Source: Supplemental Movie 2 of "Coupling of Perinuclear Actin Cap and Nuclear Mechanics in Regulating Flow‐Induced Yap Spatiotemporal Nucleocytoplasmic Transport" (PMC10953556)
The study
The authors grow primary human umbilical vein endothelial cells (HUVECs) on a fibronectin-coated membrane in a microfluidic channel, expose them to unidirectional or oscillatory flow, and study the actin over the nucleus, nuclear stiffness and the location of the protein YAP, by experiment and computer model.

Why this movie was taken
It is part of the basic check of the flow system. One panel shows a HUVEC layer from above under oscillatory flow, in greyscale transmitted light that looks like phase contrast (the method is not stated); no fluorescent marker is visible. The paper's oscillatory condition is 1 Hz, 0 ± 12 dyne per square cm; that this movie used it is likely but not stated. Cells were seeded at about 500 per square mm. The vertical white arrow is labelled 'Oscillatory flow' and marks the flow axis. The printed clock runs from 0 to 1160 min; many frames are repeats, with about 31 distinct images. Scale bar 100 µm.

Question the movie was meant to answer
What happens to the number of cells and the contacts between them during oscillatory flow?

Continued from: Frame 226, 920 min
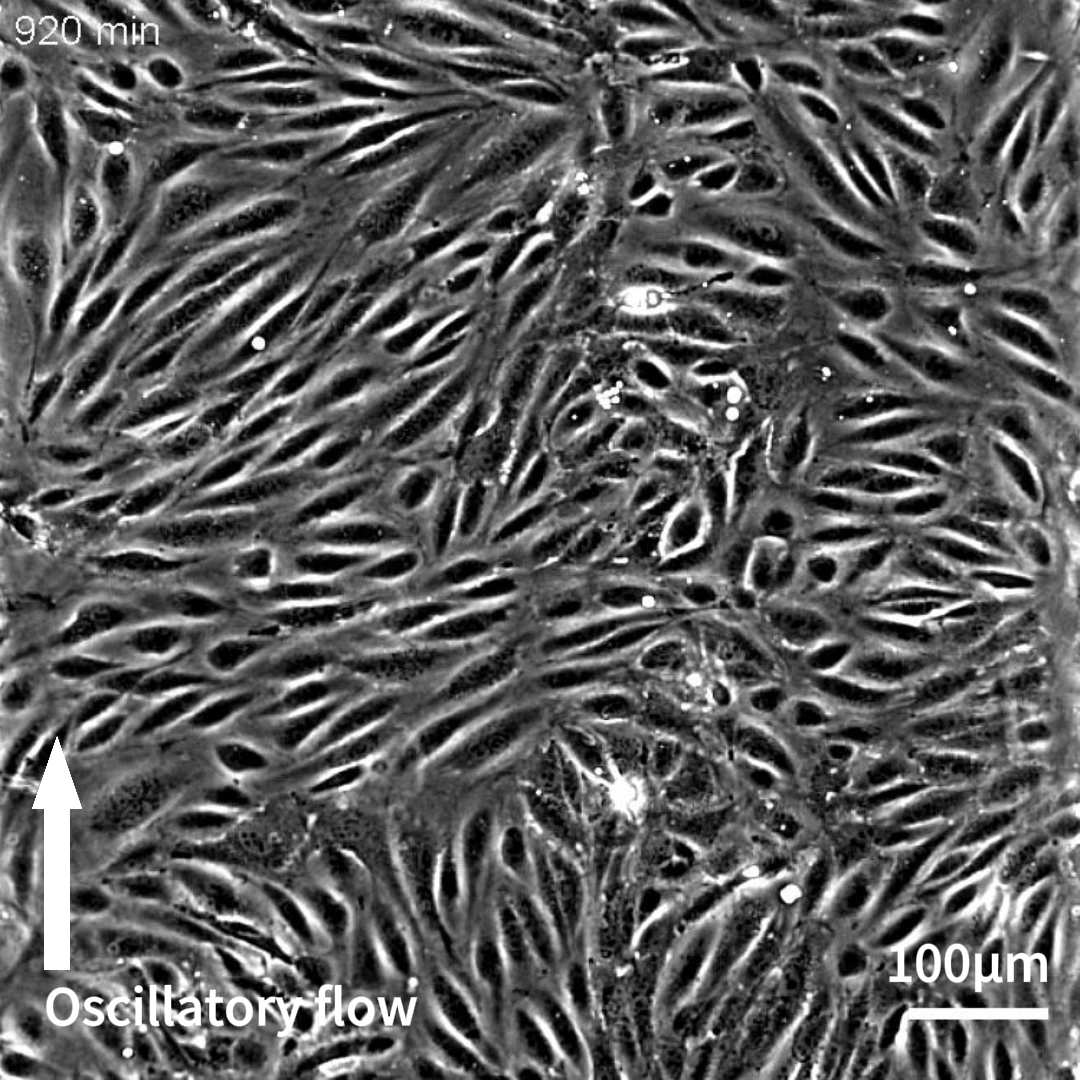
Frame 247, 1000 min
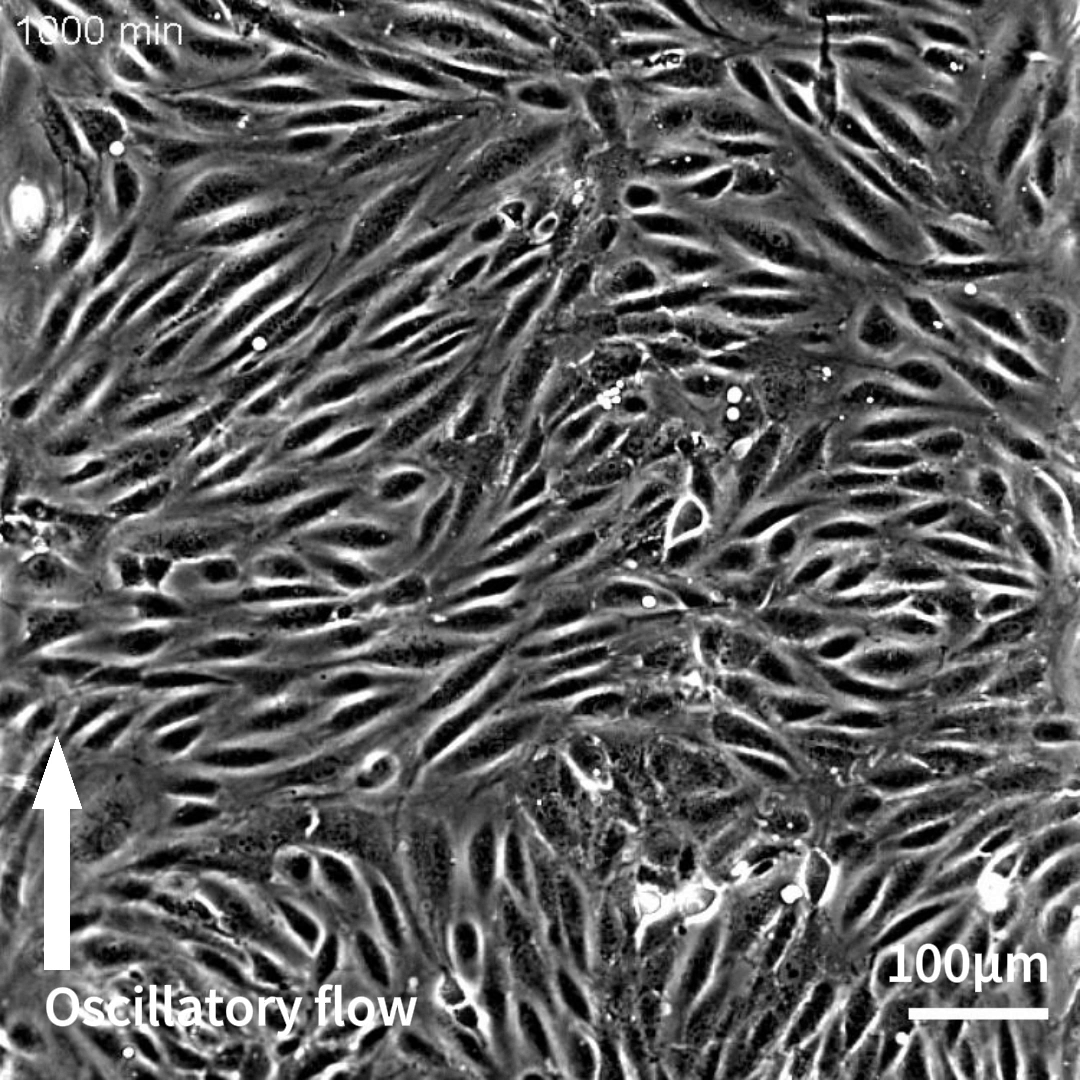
Cells are still dividing at about 16 hours, and neighbours still close around each division. Near the left edge, a spindle cell became a bright-edged oval by 960 min and is now two compact, dark daughters. Low in the sheet, left of centre, a bright-edged spindle gave a similar close pair over the same 40 min. At the upper left, a broad, spread cell has become an intensely bright ball since 960 min; it is probably entering mitosis by releasing fibronectin adhesions, though death is possible.

The spiked cell below the centre had gone by 960 min, leaving ruffled edges but no clear daughters, so death or detachment is now somewhat more likely there. The bright body above the centre also vanished, exposing intact spindle cells, as expected of material lying over the sheet. New bright clumps at the lower right could be late divisions or dying cells.

No lasting gap is evident. The across-flow order is slowly strengthening, and daughters that re-spread in the left and middle of the sheet take up the direction of the cells beside them, which is one way local order can survive cell division.

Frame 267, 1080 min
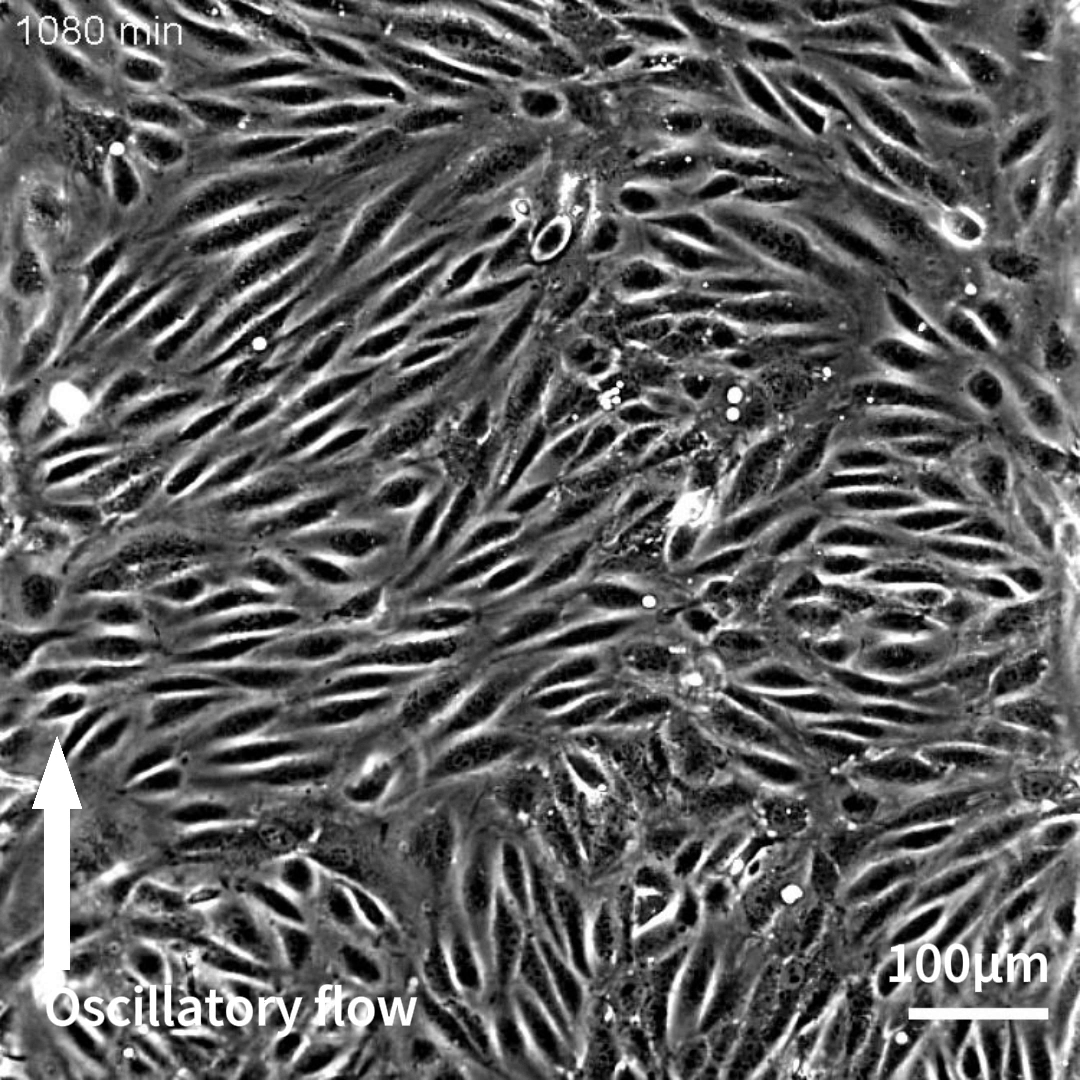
Cells still divide after 18 hours, and the sheet absorbs the daughters without a lasting gap. The bright ball at the upper left became a two-lobed body by 1040 min and has given way to flat, textured cytoplasm, so division is likely, though a blebbing cell lost to the flow is not excluded. The lower-right clumps were replaced by 1040 min by compact or elongated cells, which favours the late-division reading. The earlier daughter pairs at the left edge and low in the sheet have spread among neighbours, probably rebuilding adhesions and junctions.

At the upper right, a bright-edged spindle has shortened into an oval within 40 min, probably entering mitosis. Less certain are a new bright ball at the left, a rough clump near the centre where a bright-edged cell stood, and an enlarging rimmed oval above the centre; mitosis, death or loose attachment could explain each.

Just over half of the sheet now lies within 30° of perpendicular to the flow, and only about 15% within 30° of its axis. The fan below the centre is the main exception. Crowding alone could enlarge patches, but the sheet also turns steadily toward one direction set at a right angle to the flow, so a response to the reversing shear has to be considered.

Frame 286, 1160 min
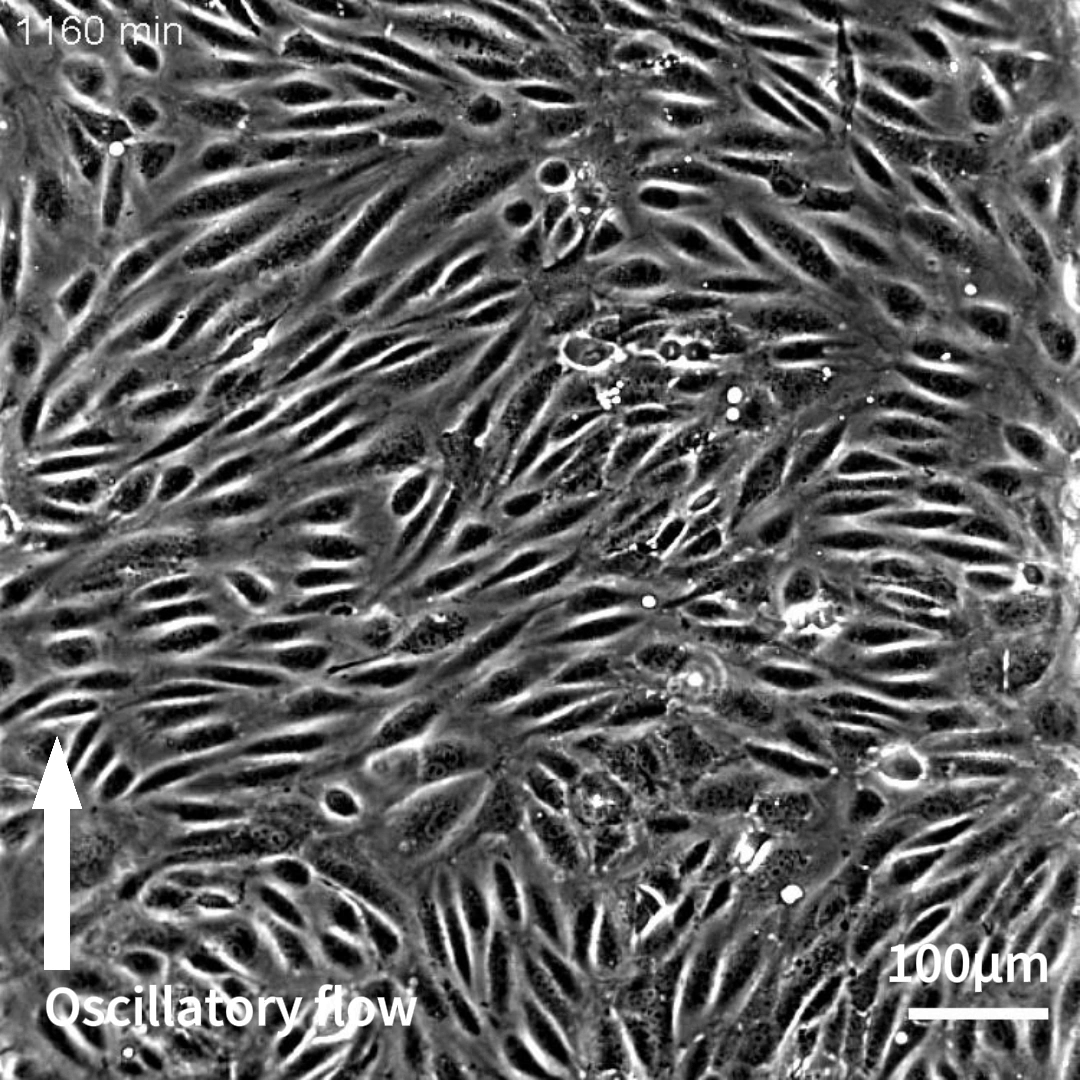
The endothelial sheet reaches about 19 hours still dividing and still closed. At the upper right, the shortened oval had become two compact dark cells by 1120 min, and these have now merged into the spindle-shaped neighbourhood, confirming mitosis. The bright ball at the left split into two lobes by 1120 min and has since given way to flat cells, so division now fits best. The rough clump near the centre left small, bright-edged cells within 40 min, compatible with division or shed material. A new bright, blebbed-looking clump right of centre could be a dying cell, and a close round pair above the centre is probably a late division.

Across the movie more than twenty cells go from rounded to paired, yet the number of cell bodies stays at roughly 800 per square mm from first to last, so there is no visible net gain: births are roughly matched by cells lost or moving out of view. Visible contacts re-form around each site; junction strength remains untested.

The cells end more ordered than they began, and mostly across the flow: about 53% of the sheet lies within 30° of perpendicular and about 12% within 30° of the axis, against 39% and 24% at 40 min. In the study's companion movie of one-way flow, about three quarters of the sheet ends along the flow. The kind of flow therefore probably matters to direction, although a static control is missing.

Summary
The HUVECs form a contact-coupled sheet that renews itself while apparently staying closed under oscillatory flow. At 0 min it is already crowded and nearly confluent. Through about 19 hours, cells round up, divide and re-spread: a double-barred, anaphase-like cell at 520 min gave compact cells by 560 min that had largely spread by 600 min, and all three barred cells of 600 min had divided by 640 min. Neighbours and daughters cover each site, probably by extending lamellae and rebuilding VE-cadherin junctions and integrin adhesions, neither of which is visible here. A few cells or clumps vanish without daughters, as at 840–880 min, so death or detachment probably runs alongside division.

The other slow change is orientation. The small parallel patches of 0 min merge into broader ones, and from about 560 min the sheet turns across the flow. The share lying within 30° of perpendicular rises from about 39% at 40 min to 53% at 1160 min, while the share within 30° of the flow axis falls from about 24% to 12%. The band through the middle becomes almost wholly perpendicular; the fan below the centre stays nearer the axis. In the companion one-way movie the cells instead end mostly along the flow.

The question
Cell number stays roughly constant: about 800 cell bodies per square mm at the start and at the end, with changes of only about 6%, near the limit of what such a count can resolve. More than twenty divisions are visible, so births must be roughly balanced by cells lost or moving out of view. Visible contacts persist and re-form around each division. Smooth, featureless ground stays near 2% of the field, and its largest patches are about the size of one cell, with no growing gap; thin lamella and bare membrane cannot be told apart there. Transmitted light cannot show junction maturity or leakiness, and without a static control the effect of oscillation on turnover remains untested.

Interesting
1. The cells turn across the reversing flow. On average the sheet ends about 10° nearer perpendicular, and the direction is opposite to that under one-way flow. Other HUVECs under 1 Hz bidirectional flow failed to align (PMC6589088), while endothelial cells under strong one-way flow of 8 Pa aligned perpendicular but at 1.4 Pa aligned along it (PMC9165505); the likely shear here is nearer the weaker case. Avoidance of the shear axis, membrane strain, or crowding that amplifies the slight initial bias could each explain it. I am confident of the turn in this one field, unsure of its cause. Test with static and rotated-flow controls, more fields and membrane-strain measurements.

2. Some dividing cells round incompletely, and at 600 min two of three bars lie across the cell's long axis. Retained shape may orient division and so reinforce patches. I am moderately sure, from few cells. Image labelled chromosomes and membranes, and compare spindle, cell and patch axes.

3. Cells below the centre keep bright, scalloped borders at 600 and 840 min, unlike their smooth-sided spindle neighbours. Overlapping lamellae, active junction remodelling or a distinct cell state could explain this. The texture is fairly clear, its meaning a guess. Image live VE-cadherin and actin, then map local permeability and YAP.

